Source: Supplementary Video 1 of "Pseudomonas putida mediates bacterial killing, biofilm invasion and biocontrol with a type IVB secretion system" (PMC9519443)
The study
The authors grow P. putida IsoF, a root colonizer, together with other soil- and plant-associated bacteria on agar, in biofilms and on tomato plants, and test how the strains affect one another and which genes are involved.

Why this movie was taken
It shows a mixed culture of two strains at the level of single cells. Wild-type IsoF carries Gfp (green); the second strain, P. putida KT2442, is untagged and appears grey. The medium contains propidium iodide (shown in magenta), which stains dead cells. According to the methods for this type of assay, a 1:1 mixture is placed on a thin pad of minimal-medium agar under a cover slip and imaged by confocal microscopy with a 100x oil objective. Single panel; images every 15 min. The caption says 4 h, but the printed clock runs from 0:00 to about 3:02 (h:min). Scale bar 10 µm.

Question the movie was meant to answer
When the two strains grow side by side, do cells of either strain die, and if so which ones, when and where?

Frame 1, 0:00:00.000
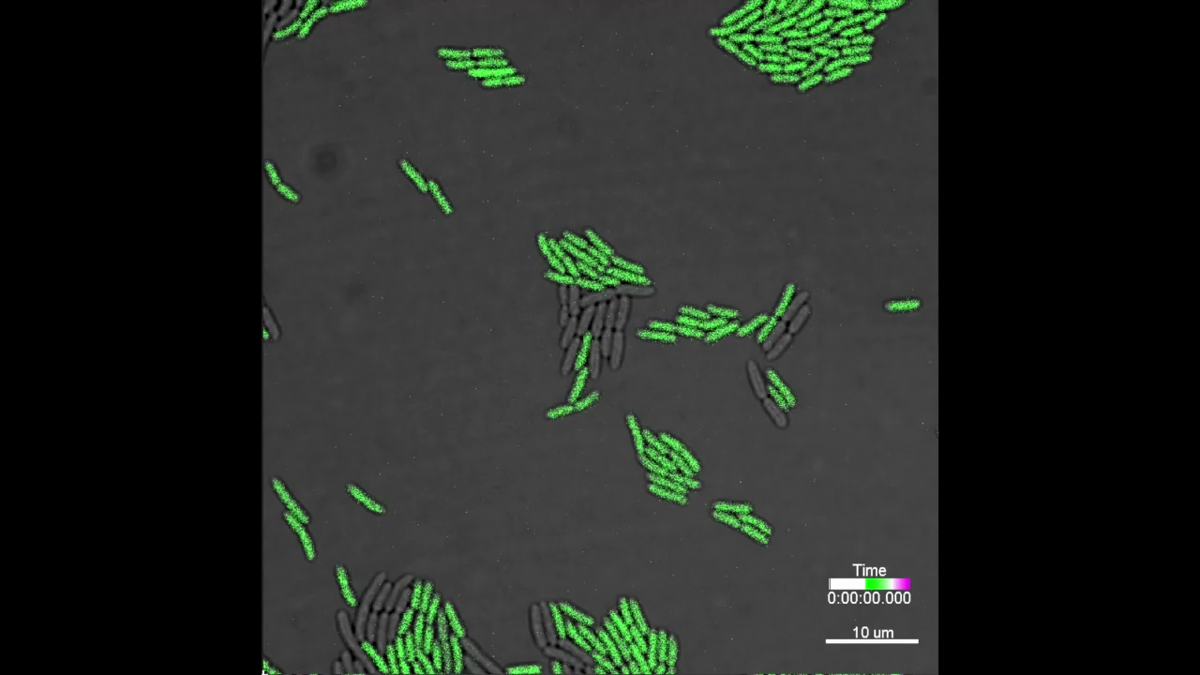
Two rod-shaped soil pseudomonads, both long classed as P. putida, are competing for space and nutrients on a thin agar pad. Each cell elongates, divides across its middle and leaves its daughters beside it, so founders become flat clonal patches that eventually collide. Wild-type IsoF makes Gfp; KT2442 is unlabelled and visible only by transmitted light. Propidium iodide is kept out by an intact envelope and binds nucleic acids once the membrane is breached, so it reports lost membrane integrity, usually death. Soil pseudomonads can harm rivals with diffusible toxins or with secretion machines that inject effectors on contact. Either strain could be the attacker: KT2442 is a variant of KT2440, which kills with a type VI secretion system (PMC5363822), and the IsoF genome encodes an antibacterial type IVB system as well as a type VI cluster (PMC13600407). The pattern of death should help separate the possibilities: diffusible toxins could kill across gaps, whereas injection should kill at borders.

At the start, both strains look healthy: no cell is propidium-positive, and KT2442 rods are smooth and intact even where they touch IsoF. Paired cells and aligned patches suggest both have already divided on the pad. IsoF outnumbers KT2442 in this field and also forms patches of its own, but every KT2442 group adjoins IsoF, leaving no isolated KT2442 here for comparison. Contact exists, without visible damage yet.

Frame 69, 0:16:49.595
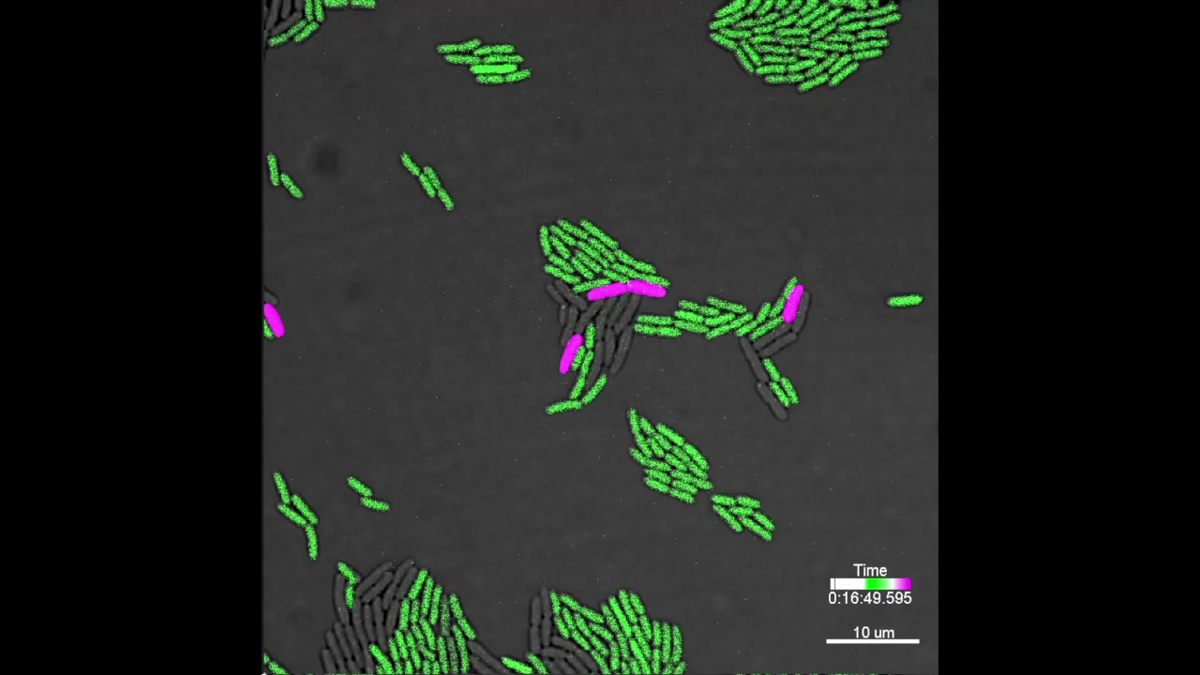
KT2442 cells have begun to die where they touch IsoF. Five rods are now filled with propidium iodide: two end to end along the central IsoF patch, one farther down that group, one in the small cluster beside it and one at the field edge. Each occupies the place of an unlabelled rod, so these are KT2442 and not IsoF that lost Gfp. All five border IsoF, while KT2442 neighbours just behind them still exclude the dye. That favours contact-dependent injection, probably by IsoF, over a freely diffusing toxin, though a very short-range toxin remains possible.

The victims keep their rod shape, so their envelopes leak but the cell wall still holds; they have not burst. Contact does not kill at once: many KT2442 cells bordering IsoF in the larger lower patches remain unstained, perhaps because hits are infrequent or damage takes time. No IsoF cell is stained, and IsoF keeps dividing, with one lone rod now two cells.

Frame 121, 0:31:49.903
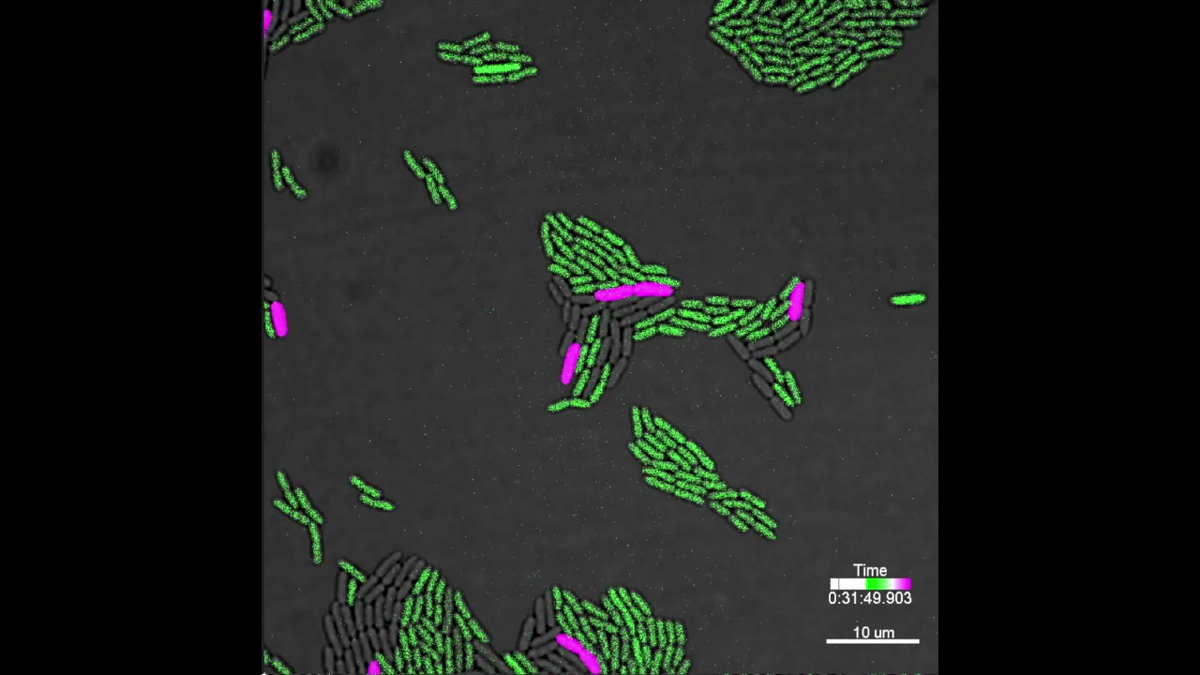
KT2442 is still being killed one or a few cells at a time, and damage has now reached both larger patches that looked untouched. In the lower patch on the right, two rods lying end to end against IsoF have filled with propidium iodide. At the base of the lower-left patch one more has done so beside an IsoF rod, partly cut off by the field edge. A fourth, at the upper left, is also cut off, so its contacts cannot all be seen.

The five earlier victims have kept their shape and not divided, while living KT2442 in the central group has divided around them. KT2442 cells pressed against the dead pair still exclude dye, so leaking victims do not visibly poison their neighbours. Dead cells may even shield those behind them from IsoF, as corpses do around type VI attackers (PMC7274471).

Two IsoF patches have grown together without any staining, consistent with immunity to their own effectors. KT2442 is losing cells but is not yet prevented from growing.

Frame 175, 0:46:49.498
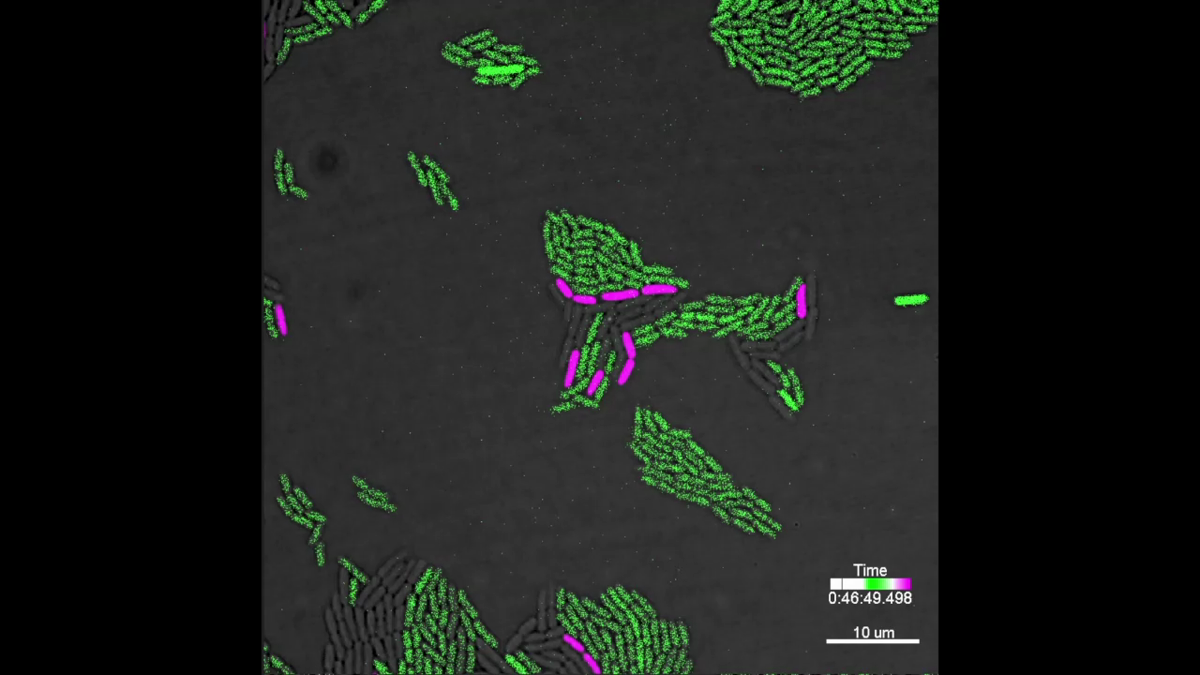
IsoF's killing has intensified around the central KT2442 group, where five more rods have taken up propidium iodide. Two extend the earlier pair into a row of four corpses along the upper IsoF patch. Another was sandwiched between IsoF rows. The last two lie end to end on the other flank: one meets the tip of the IsoF arm, and the other had an IsoF rod beside it in the previous frame. Death is thus spreading along the interface, not inward, since KT2442 just behind the row still excludes dye. This strengthens the case for contact-dependent injection; the clustering probably reflects how many IsoF cells each KT2442 rod touches.

Contact still does not guarantee rapid death: the large lower-left KT2442 patch shows no new victims despite its long IsoF border. IsoF keeps expanding, unstained. The corpses remain rod-shaped; their apparent thinning probably reflects a focus change, as living cells look fainter too.

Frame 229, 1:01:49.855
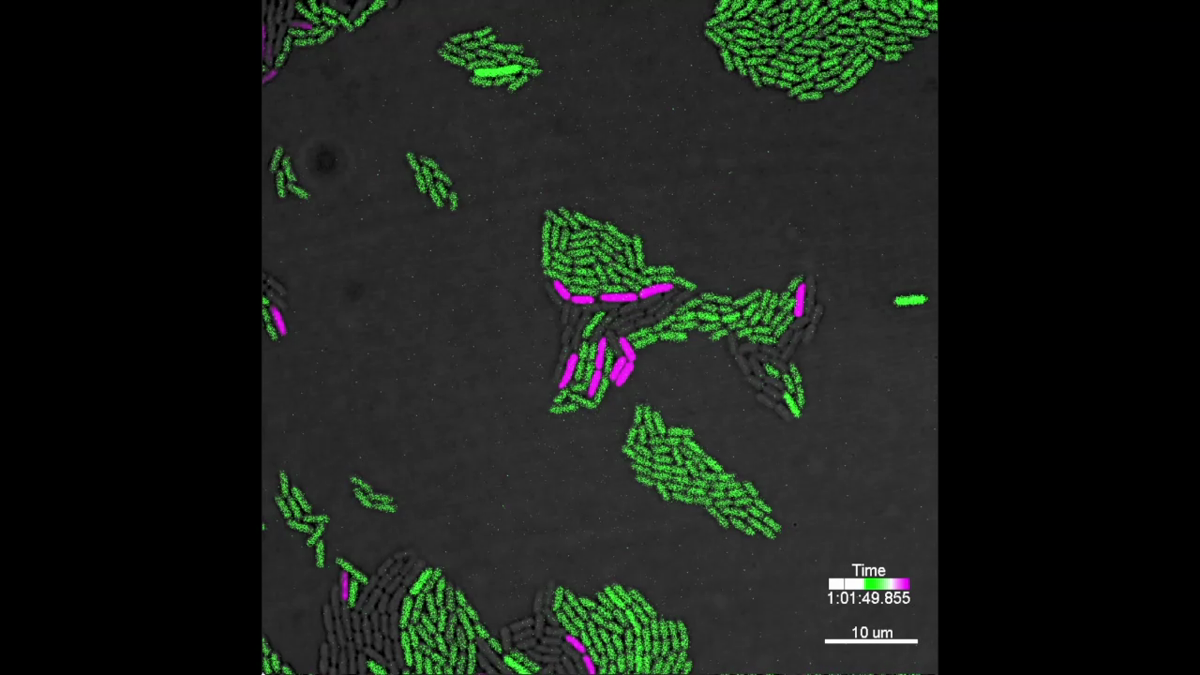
IsoF is still killing KT2442 cell by cell along shared borders, and the lower-left patch, where only a rod at its base had died, now has a victim at its outer edge. That rod was wedged between two IsoF cells, while KT2442 along the patch's long, straight IsoF border still excludes dye. Two more rods have taken up propidium iodide in the central group: one between IsoF rows, end to end with an earlier corpse, and one in the narrow strip between IsoF and the dead pair on the flank. At least two others have been stained in the upper-left group, one against IsoF and one partly cut off by the field edge.

Being flanked by IsoF probably raises the chance of a lethal hit, as expected for contact-dependent injection. The dimmer dye in the lower-left and upper-left victims may mean recent permeabilization, though focus could contribute.

The four corpses under the upper IsoF patch remain a barrier, and no KT2442 directly behind them has become stained. IsoF remains unstained. The small right-hand KT2442 cluster has no new deaths despite touching IsoF, so contact is still not promptly fatal.

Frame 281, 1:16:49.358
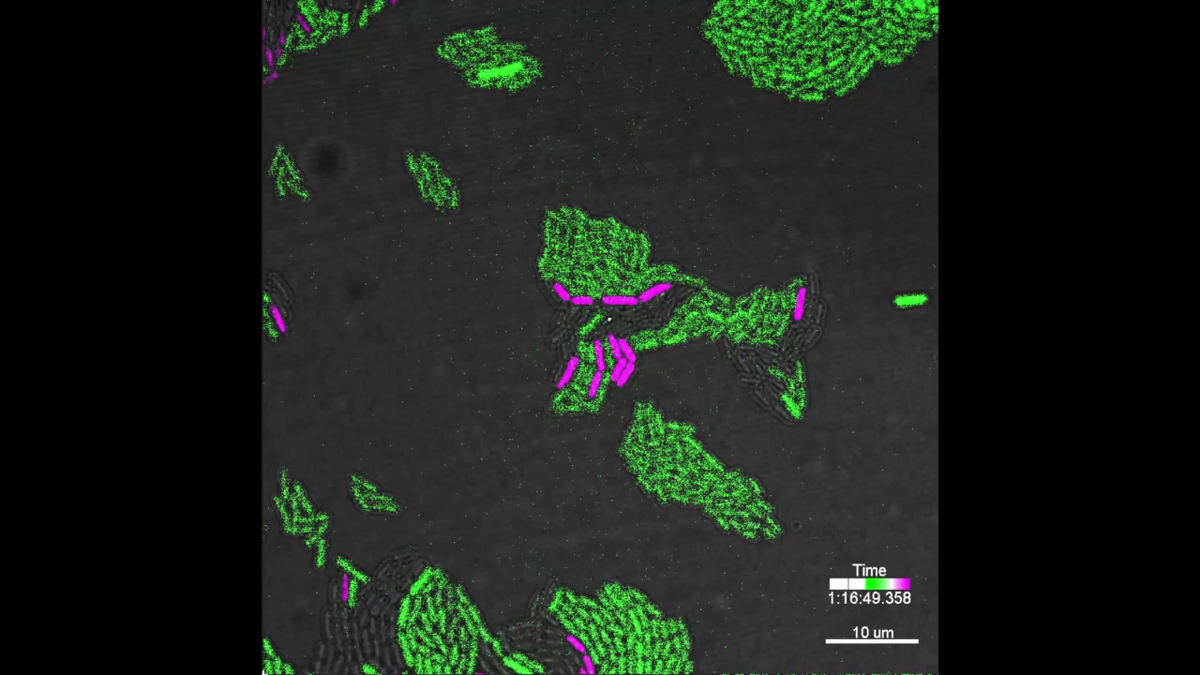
IsoF is still picking off KT2442 where the strains are most intermingled. In the lower part of the central group, the unlabelled rod in the narrow space between two lines of corpses has now filled with propidium iodide. IsoF lay alongside this rod in the previous frame, so contact injection can explain its death, although its dead neighbours mean that leaked contents cannot be excluded here. In the upper-left group, at least two more rods have become stained near IsoF. A further stained sliver has appeared beside the dead pair in the lower-right patch, but it is cut off by the field edge.

The other borders held. The row of four corpses under the upper IsoF patch has gained no victim behind it, which fits shielding, and the lower-left patch and right-hand cluster show no new deaths. Corpses persist as rods, leaving fewer live KT2442 cells within IsoF's reach.

No IsoF cell is clearly stained. Its patches look like solid sheets because focus has shifted, so their growth is hard to judge.

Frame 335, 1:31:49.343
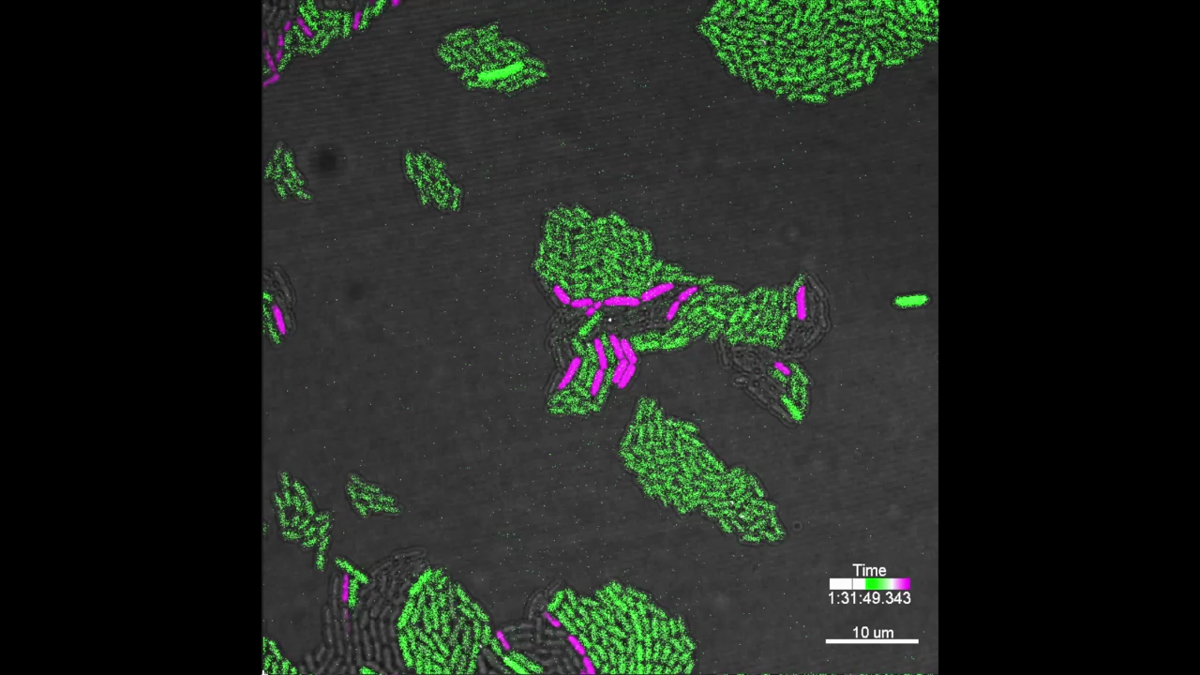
IsoF is now killing KT2442 at several fronts at once, including borders that had held through the previous interval. In the central group, two rods lying end to end against the IsoF arm have taken up propidium iodide. The right-hand cluster has a new victim at the tip of the small IsoF group, and the lower-right patch has two, one on each IsoF-facing side. Further rods are stained among IsoF at the upper left. In the lower-left patch, a rod end to end with the outer-edge victim shows a first trace of dye.

KT2442 has also died in a gap in the row of four corpses, as two short stained segments. They slant from between the second and third corpses, where the IsoF patch shows through, to the tip of a lone IsoF rod on the inner side. IsoF could have struck from either end, so this death does not show that corpses fail to shield. The paired segments may be a dividing cell or two sisters.

These scattered deaths fit repeated chance hits at contact. Even so, KT2442 along the long, straight lower-left border still excludes dye, and no IsoF cell is clearly stained.

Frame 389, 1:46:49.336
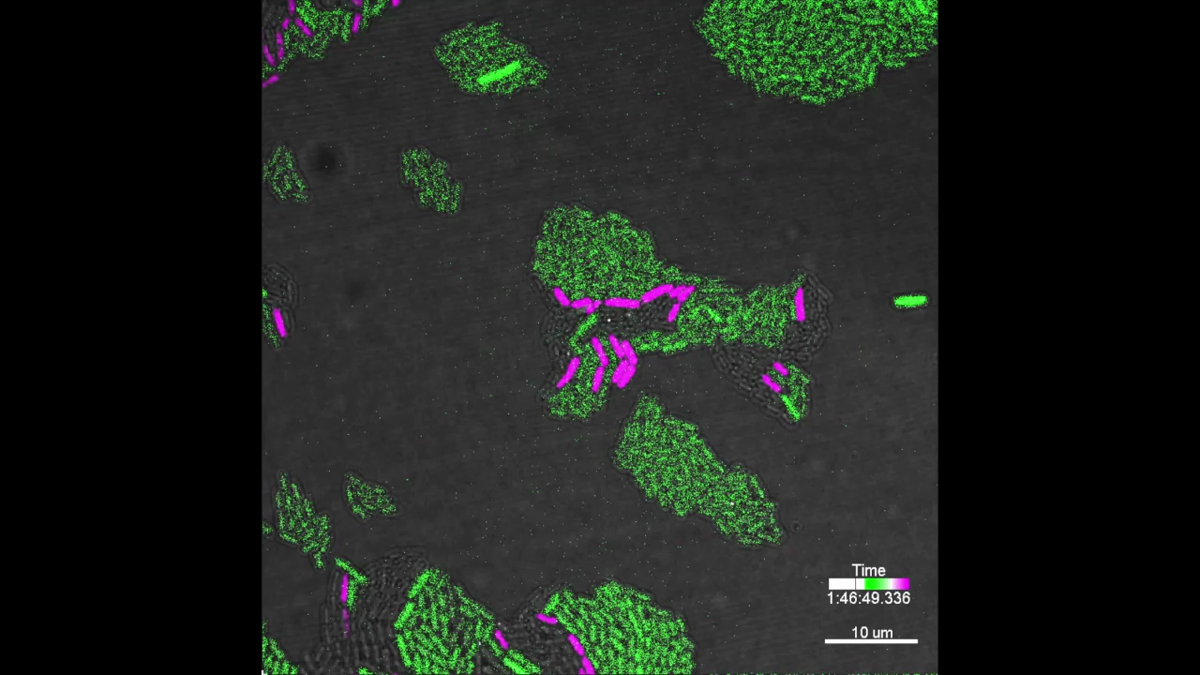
Killing by IsoF has slowed but continues along the borders. In the right-hand cluster, one more KT2442 rod, lying against the small IsoF group beside the earlier victim, has filled with propidium iodide. Where the row of corpses meets the dead pair on the IsoF arm, stain now fills the gap, probably from a newly killed short rod, though corpses pushed together could look similar. A further stained rod at the upper-left field edge may simply have been carried into view.

In the lower-left patch, the rod end to end with the outer-edge victim, faintly stained before, is now brighter, gaining far more than the corpse touching it. That suggests dye entry can take many minutes and is not explained by focus alone. Its contact with IsoF is less clear, so this death is weaker evidence for injection.

A corpse in the lower-right patch has swung away from the IsoF edge, probably pushed by growing neighbours. Most KT2442 behind the fronts still excludes dye, and no IsoF cell is clearly stained.

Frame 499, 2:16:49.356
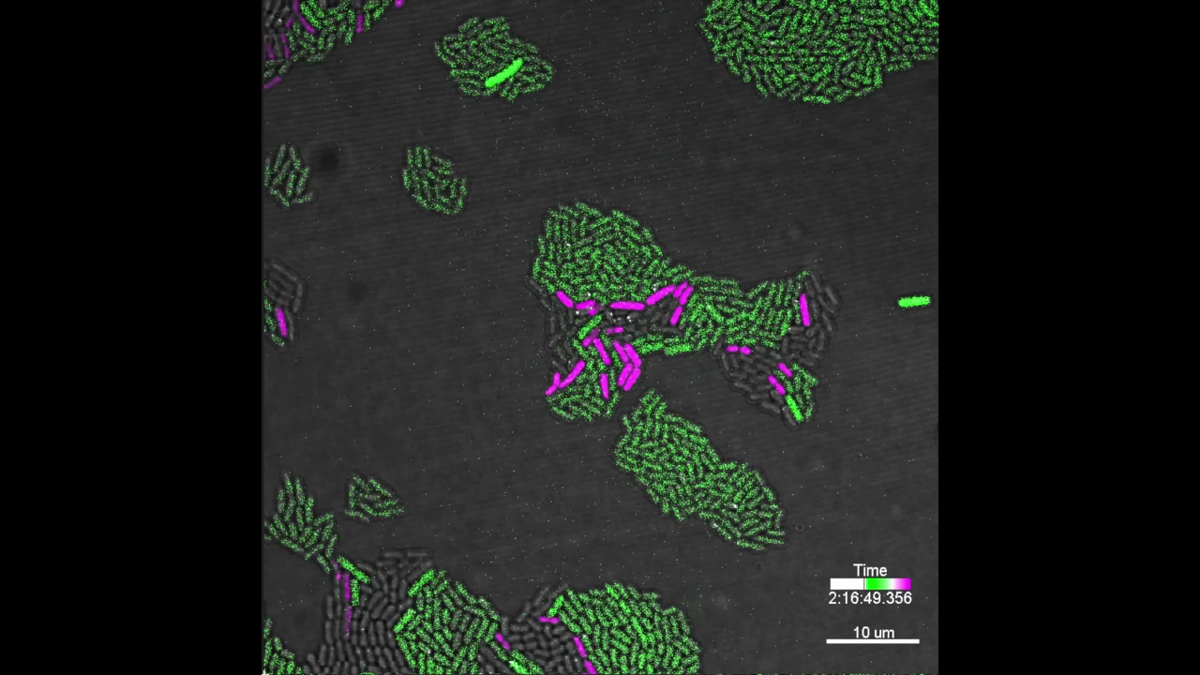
IsoF is still killing KT2442 at its borders while its own growth slows. Over these 30 minutes its free patches widen only modestly, by roughly a tenth in area, against about a quarter in a half-hour early in the movie. Growth may be limited by nutrients or oxygen on the thin pad, but attack evidently does not need rapid expansion.

Most new deaths came in the first half of the interval. A KT2442 rod beside the lone IsoF rod in the central group took up propidium iodide, as did a short one at the group's outer edge, end to end with an older corpse. Two stained segments also appeared in the right-hand cluster beneath the IsoF arm. Later, a fainter pair was stained inside the central pocket, between the lone IsoF rod and the IsoF row opposite. That position again permits injection from the inner side. A small stained spot also appeared near the IsoF tip in the lower-left patch.

Sharper focus now resolves individual IsoF rods, and none is clearly stained, consistent with self-immunity. Many KT2442 rods remain intact, even along the straight lower-left border, so killing is still patchy.

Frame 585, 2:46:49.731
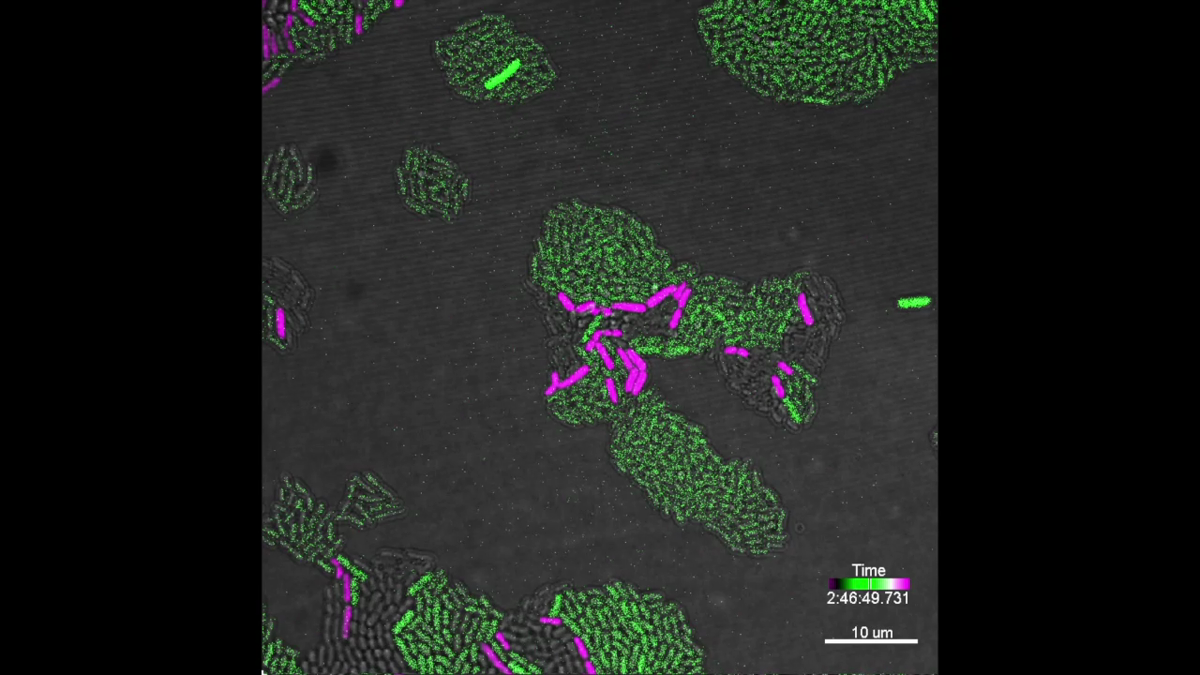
IsoF has added few victims in these 30 minutes, and the main change is that cells already hit have filled with dye. The faint pair in the central pocket brightened during the first half, as did two dim rods at the upper-left field edge, and the dim rods and small spot in the lower-left patch are now strongly stained. Beside the fully stained corpse it touches, the long-faint lower-left rod has gone from about half as bright to nearly equal. This supports gradual loss of envelope integrity after an attack, since focus should affect both cells alike.

The clearest new victim is a KT2442 rod in the narrow strip between the edge of the lower-left IsoF patch and a short IsoF line, faint at first and then bright, again at a two-sided contact. A short stained segment was also added in the gap in the row of corpses, at the tip of the lone IsoF rod.

The long IsoF patch has now met the IsoF cells below the central group, so some growth continues. None stains at the new junction, consistent with mutual immunity. The right-hand cluster and straight lower-left border show no new deaths. Probably corpses limit contact and slower metabolism reduces attacks.

